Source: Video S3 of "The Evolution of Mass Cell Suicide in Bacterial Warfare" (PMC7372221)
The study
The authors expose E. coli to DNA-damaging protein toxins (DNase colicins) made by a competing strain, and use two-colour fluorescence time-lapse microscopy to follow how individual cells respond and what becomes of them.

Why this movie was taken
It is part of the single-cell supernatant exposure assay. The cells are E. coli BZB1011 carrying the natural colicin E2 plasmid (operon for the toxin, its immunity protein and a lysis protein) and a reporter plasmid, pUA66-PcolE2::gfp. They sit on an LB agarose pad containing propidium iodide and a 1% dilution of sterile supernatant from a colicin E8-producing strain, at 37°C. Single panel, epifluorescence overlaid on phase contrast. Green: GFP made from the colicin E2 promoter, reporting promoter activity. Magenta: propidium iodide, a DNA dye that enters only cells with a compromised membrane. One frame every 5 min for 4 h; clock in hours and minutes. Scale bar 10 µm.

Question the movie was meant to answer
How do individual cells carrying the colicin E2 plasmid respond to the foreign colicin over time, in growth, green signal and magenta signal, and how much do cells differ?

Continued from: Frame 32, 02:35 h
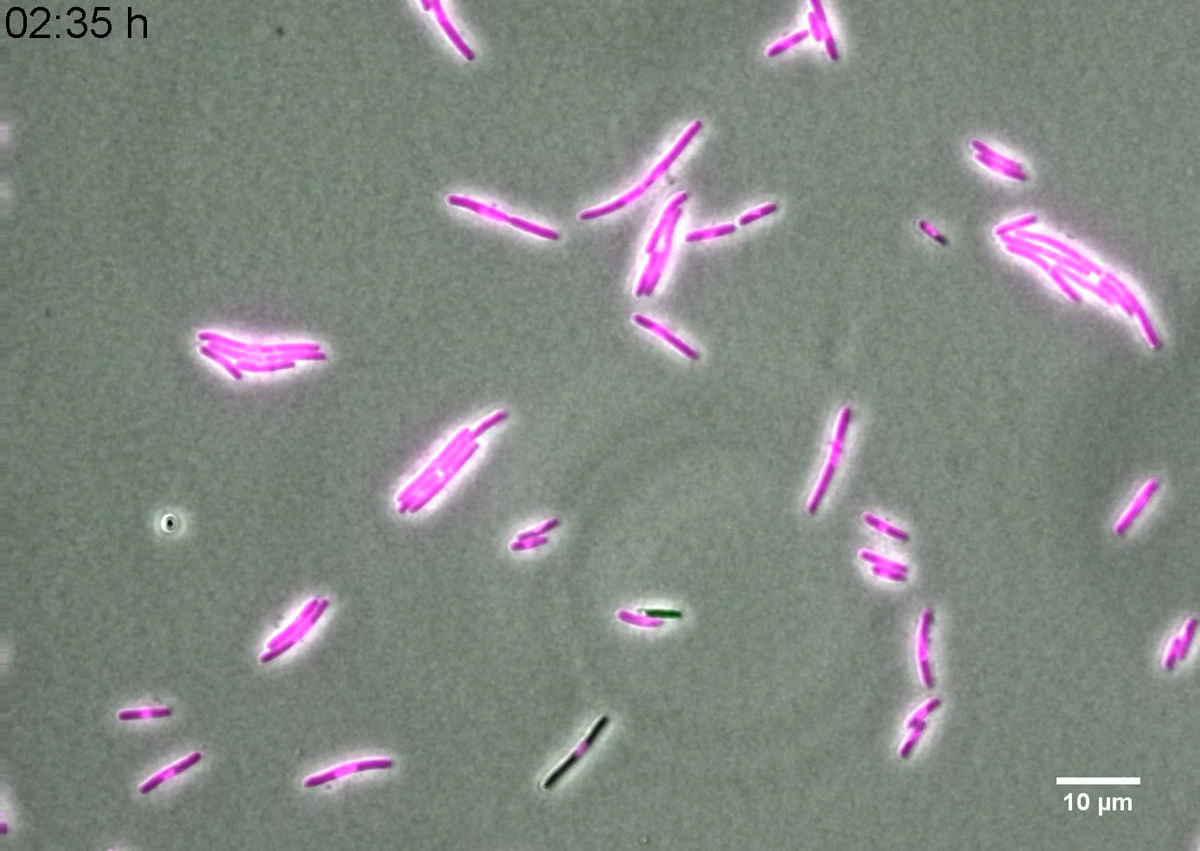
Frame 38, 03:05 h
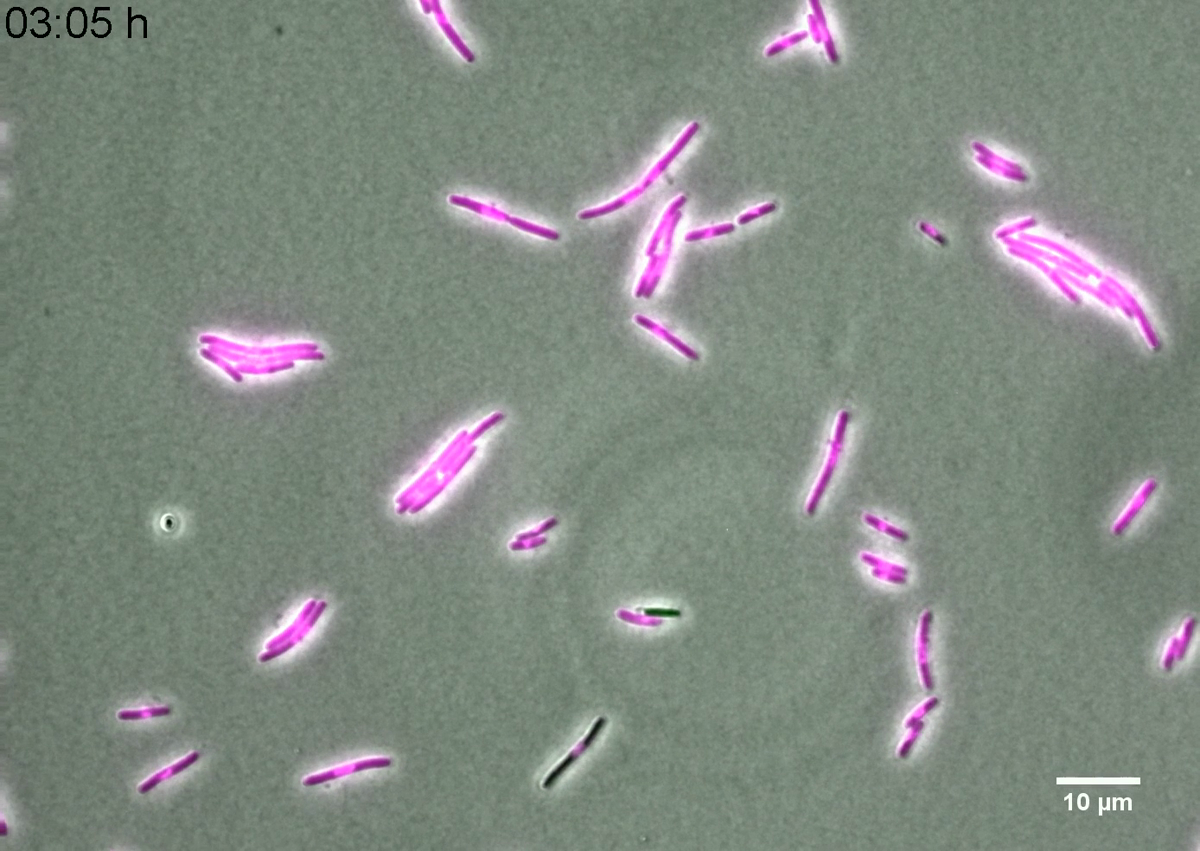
The population remains in its end state: no cell lyses, and none resumes growth. The paired rod still excludes propidium iodide at unchanged length, but its GFP keeps fading slowly. It has now stayed unstained about 75 minutes longer than the last strong inducer. Since it had induced strongly and shortened early, it is better read as a cell whose lysis stalled than as one still on its way, though whether its membrane resealed, and whether it is viable, remain untested.

The corpses only continue their slow decay. In several isolated rods, propidium iodide draws in slightly further from the ends, leaving brighter patches, while the packed clusters dim only about half as much. This fits gradual DNA loss or compaction, with bleaching still possible. The lower rod keeps its midcell remnant and, like a few long filaments, shortens by another few percent at most. With the membrane barrier gone, this is probably passive wall relaxation; the walls still hold their rod shape.

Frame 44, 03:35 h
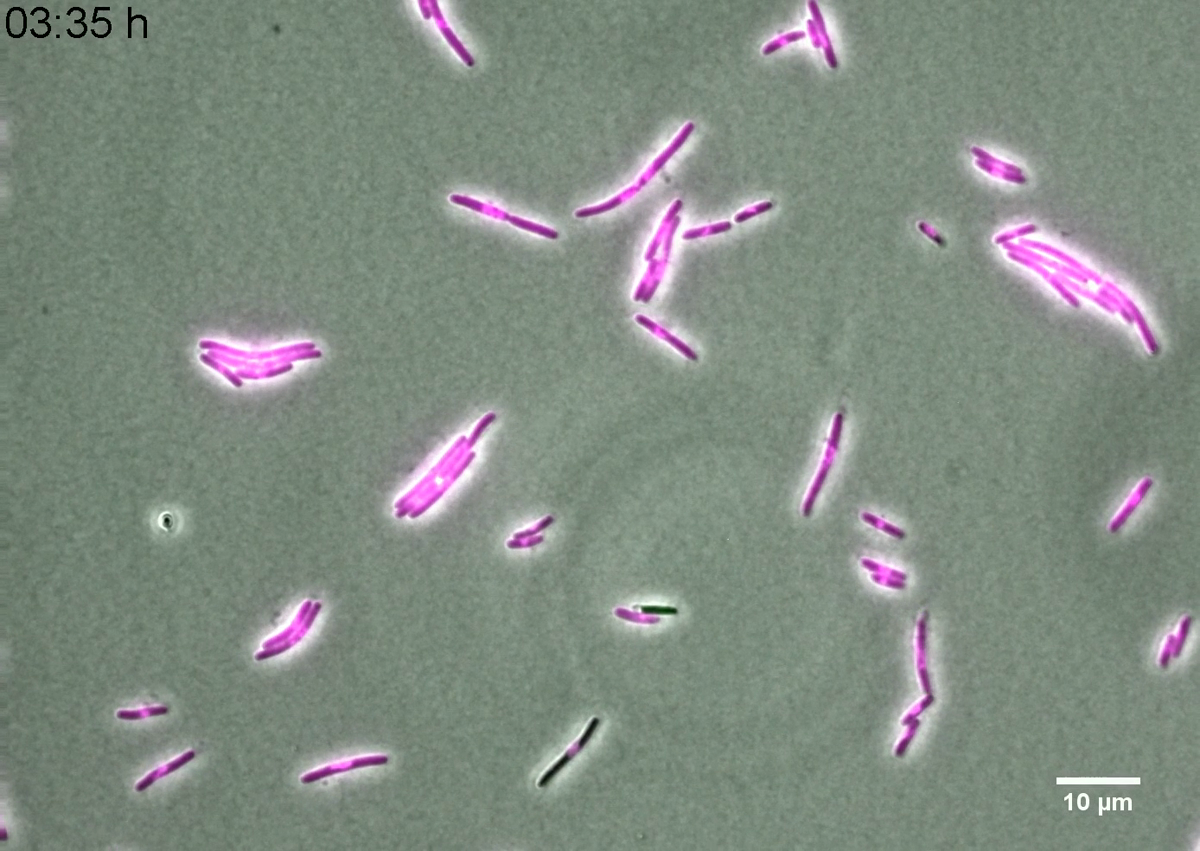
The population stays in its end state: no cell lyses, divides or resumes growth. The paired rod excludes propidium iodide at unchanged length, now about 105 minutes after the last strong inducer stained. Its GFP continues to sink, as expected of an arrested cell with little ongoing synthesis; slow leakage or bleaching could drain the rest. Nothing suggests that it is moving toward abrupt lysis, though viability is untested.

The dead cells only decay further. Propidium iodide dims a little more along isolated rods and filaments, and in the cell protruding from the compact central cluster, leaving brighter patches where DNA probably remains compact. The packed clusters now dim as well, by about a tenth, so part of the loss is shared by the whole population, and bleaching is a fair explanation for that part; the faster loss in some isolated rods still points to cell-specific DNA degradation or loss. The lower rod keeps its midcell remnant. Corpses shift slightly against each other without breaking, so their walls still hold them in shape.

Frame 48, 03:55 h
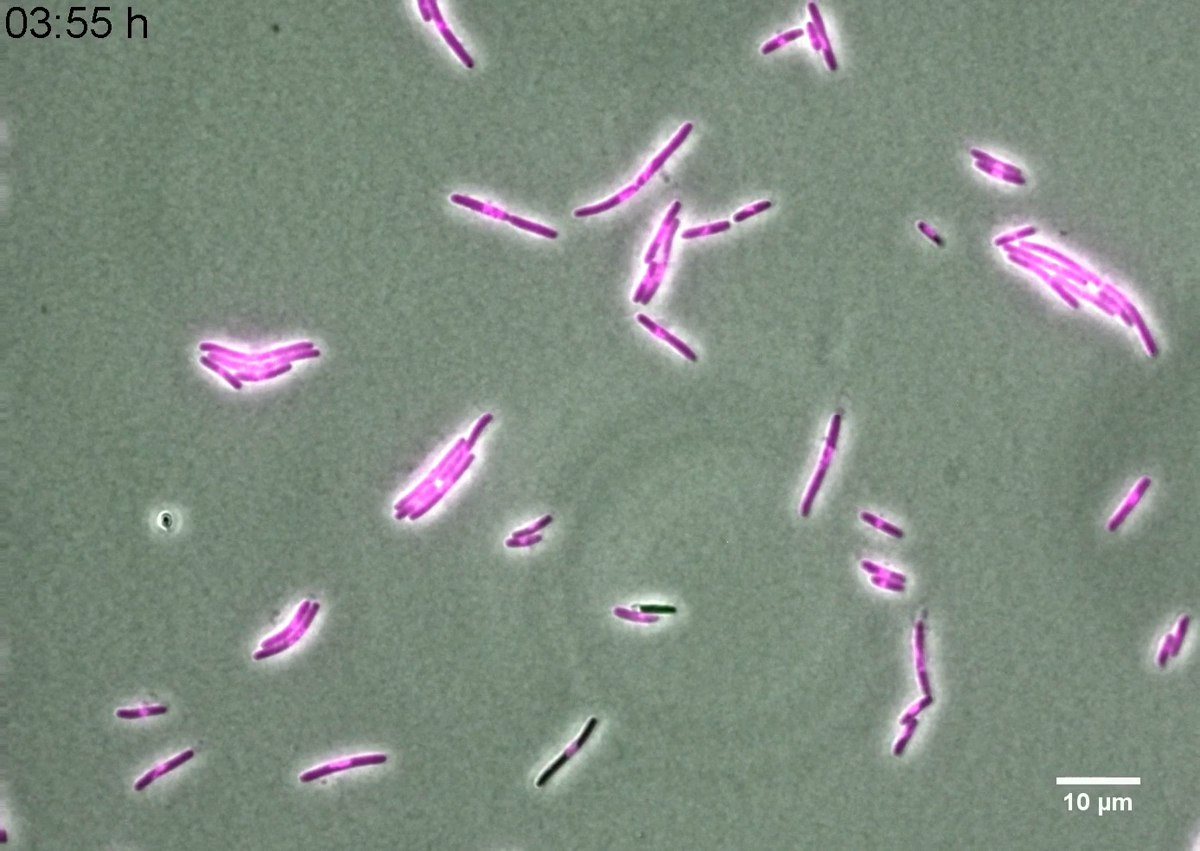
The population remains in its end state: no cell lyses, divides or resumes growth. The paired rod still excludes propidium iodide at unchanged length, and its now weak GFP hardly changes, about two hours after the last strong inducer stained. This makes stable arrest likelier than slow progress toward lysis, though its viability is untested. Foreign colicin has thus left almost every cell permeable; cells differed mainly in when and how fast they induced and lysed, and one died after only slight visible induction.

The corpses barely change, with propidium iodide slightly weaker, mostly toward the ends of isolated rods. The lower rod, where little dye masks the phase contrast, is still dark along its length outside the midcell remnant. The corpses are therefore not empty shells: GFP escaped, but dense material, probably ribosomes and other large complexes, seems to stay inside the wall.

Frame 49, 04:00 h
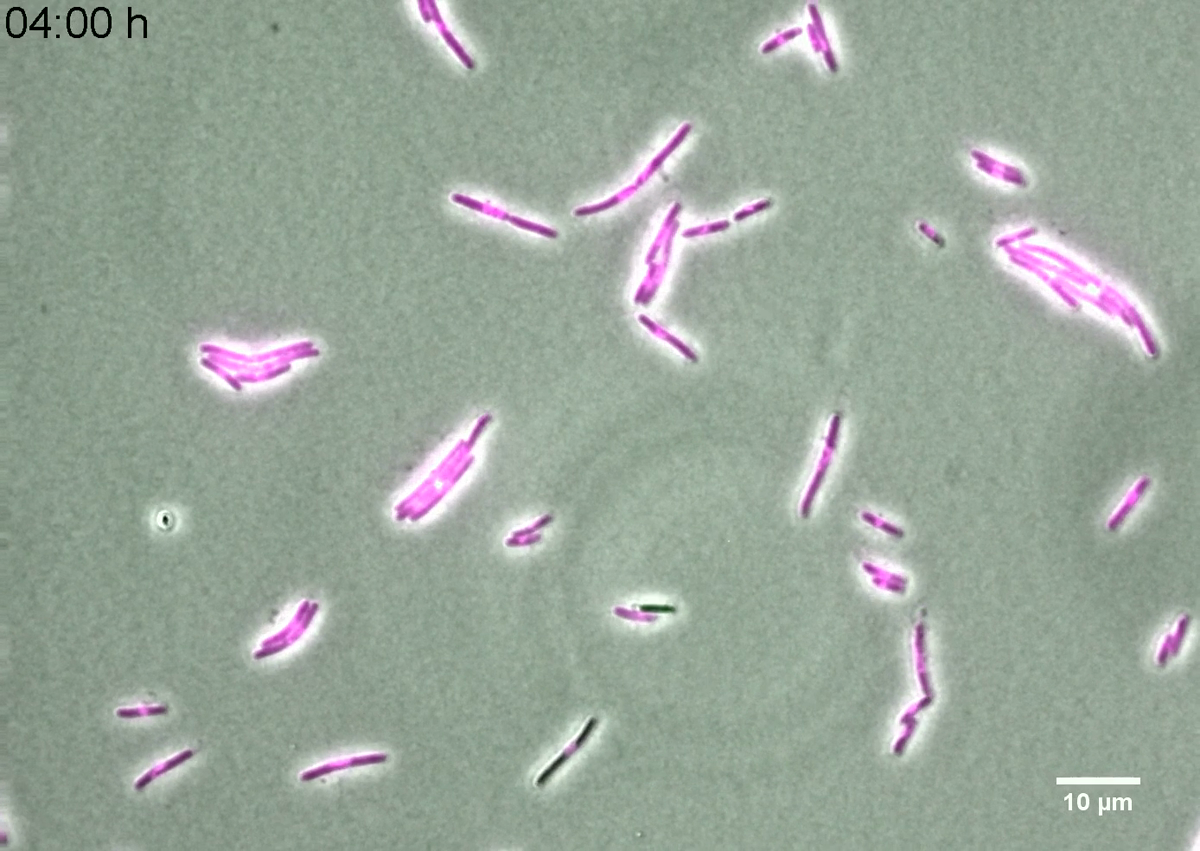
The population does not visibly change in the last five minutes: no cell lyses, divides or resumes growth. The whole field turns paler by about the same amount in cells and background, which is an imaging change and not a response. The paired rod still excludes propidium iodide at unchanged length, so its arrest lasts to the end of the movie. It keeps a little GFP, less than a third of its level at 01:05 but still clearly above the dye-free ends of the lysed lower rod, so its membrane probably remains at least partly closed.

Over four hours, then, these cells mostly answered the foreign colicin by switching on their own colicin promoter and then becoming permeable, at times spread over about an hour and a half. This fits self-lysis that releases colicin E2. The movie shows GFP escaping but does not report colicin itself, nor how much E8 damage alone contributed to death.

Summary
These E. coli respond to a competitor's DNase toxin by switching on their own colicin E2 operon, and nearly all then become permeable. From other work, DNA damage activates RecA, LexA cleaves itself, and the SOS response frees the promoter (PMC4353708) while blocking division. Here GFP rises within 5–15 min while most cells keep elongating, many into filaments. From 20–25 min, bright cells lose GFP and stain with propidium iodide; about two-fifths are permeable by 00:45. Moderate inducers follow by about 01:05, and the last between 01:10 and 01:50. Several cells shorten by about a tenth while still bright, then leak, consistent with early turgor loss; they keep their rod shape, so the wall outlasts the membrane barrier. The operon's lysis protein probably drives this: in the companion movie, cells without the E2 plasmid in the same supernatant induce GFP, but none loses it before about 02:25 or stains clearly. After 01:50 no cell lyses or regrows. One paired rod induces strongly, shortens by a fifth at 30 min, and never stains while its GFP slowly fades.

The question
The movie answers this clearly for what cells do, but only partly for why. Nearly all cells induce the promoter, most grow for a while, then lose GFP and stain. Cells differ mainly in timing: GFP is already uneven at 00:00; at 00:45 stained cells lie beside bright, elongating ones and dim late inducers; by 02:05 one unstained rod remains. Staining thus spreads from about 20 min to 01:50. Growth ranges from almost none to long filaments, and one isolated rod stains after only slight induction. The plasmid-free cells point to the E2 plasmid as the cause of early lysis, but they lack the toxin and immunity genes as well as the lysis gene. GFP escape is visible, but colicin release is not, and neither is the separate contribution of E8 damage.

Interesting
1. Cells brighter at 15 min tend to stain sooner (rank correlation about −0.5 across 17 separable rods); the trend is weaker at 00:00, and late inducers repeat the same sequence. Early induction rate or reporter copy number may set death time. Moderately sure of the trend, unsure of cause. Test: track every cell's GFP against lysis time, with a chromosomal reporter and a second SOS reporter.

2. Propidium iodide retreats from the ends of corpses, and in the lower rod to a midcell remnant after it stains at 01:10. Nucleases, possibly colicin, may digest DNA inside the wall. The lower rod's loss is clear; elsewhere bleaching may contribute, since packed clusters also dim. Test: vary illumination, use a labelled nucleoid protein, and compare nuclease-dead colicin E2.

3. One strongly induced rod shortens and leaves a remnant at one pole at 30 min, then stays unstained and non-growing for 3.5 h while its GFP fades. Its lysis may have stalled or its membrane resealed. The events are clear, but this is one cell, its viability is unknown, and a cell with degraded DNA could also fail to stain. Test: wash out the toxin, watch for regrowth, and measure membrane potential.

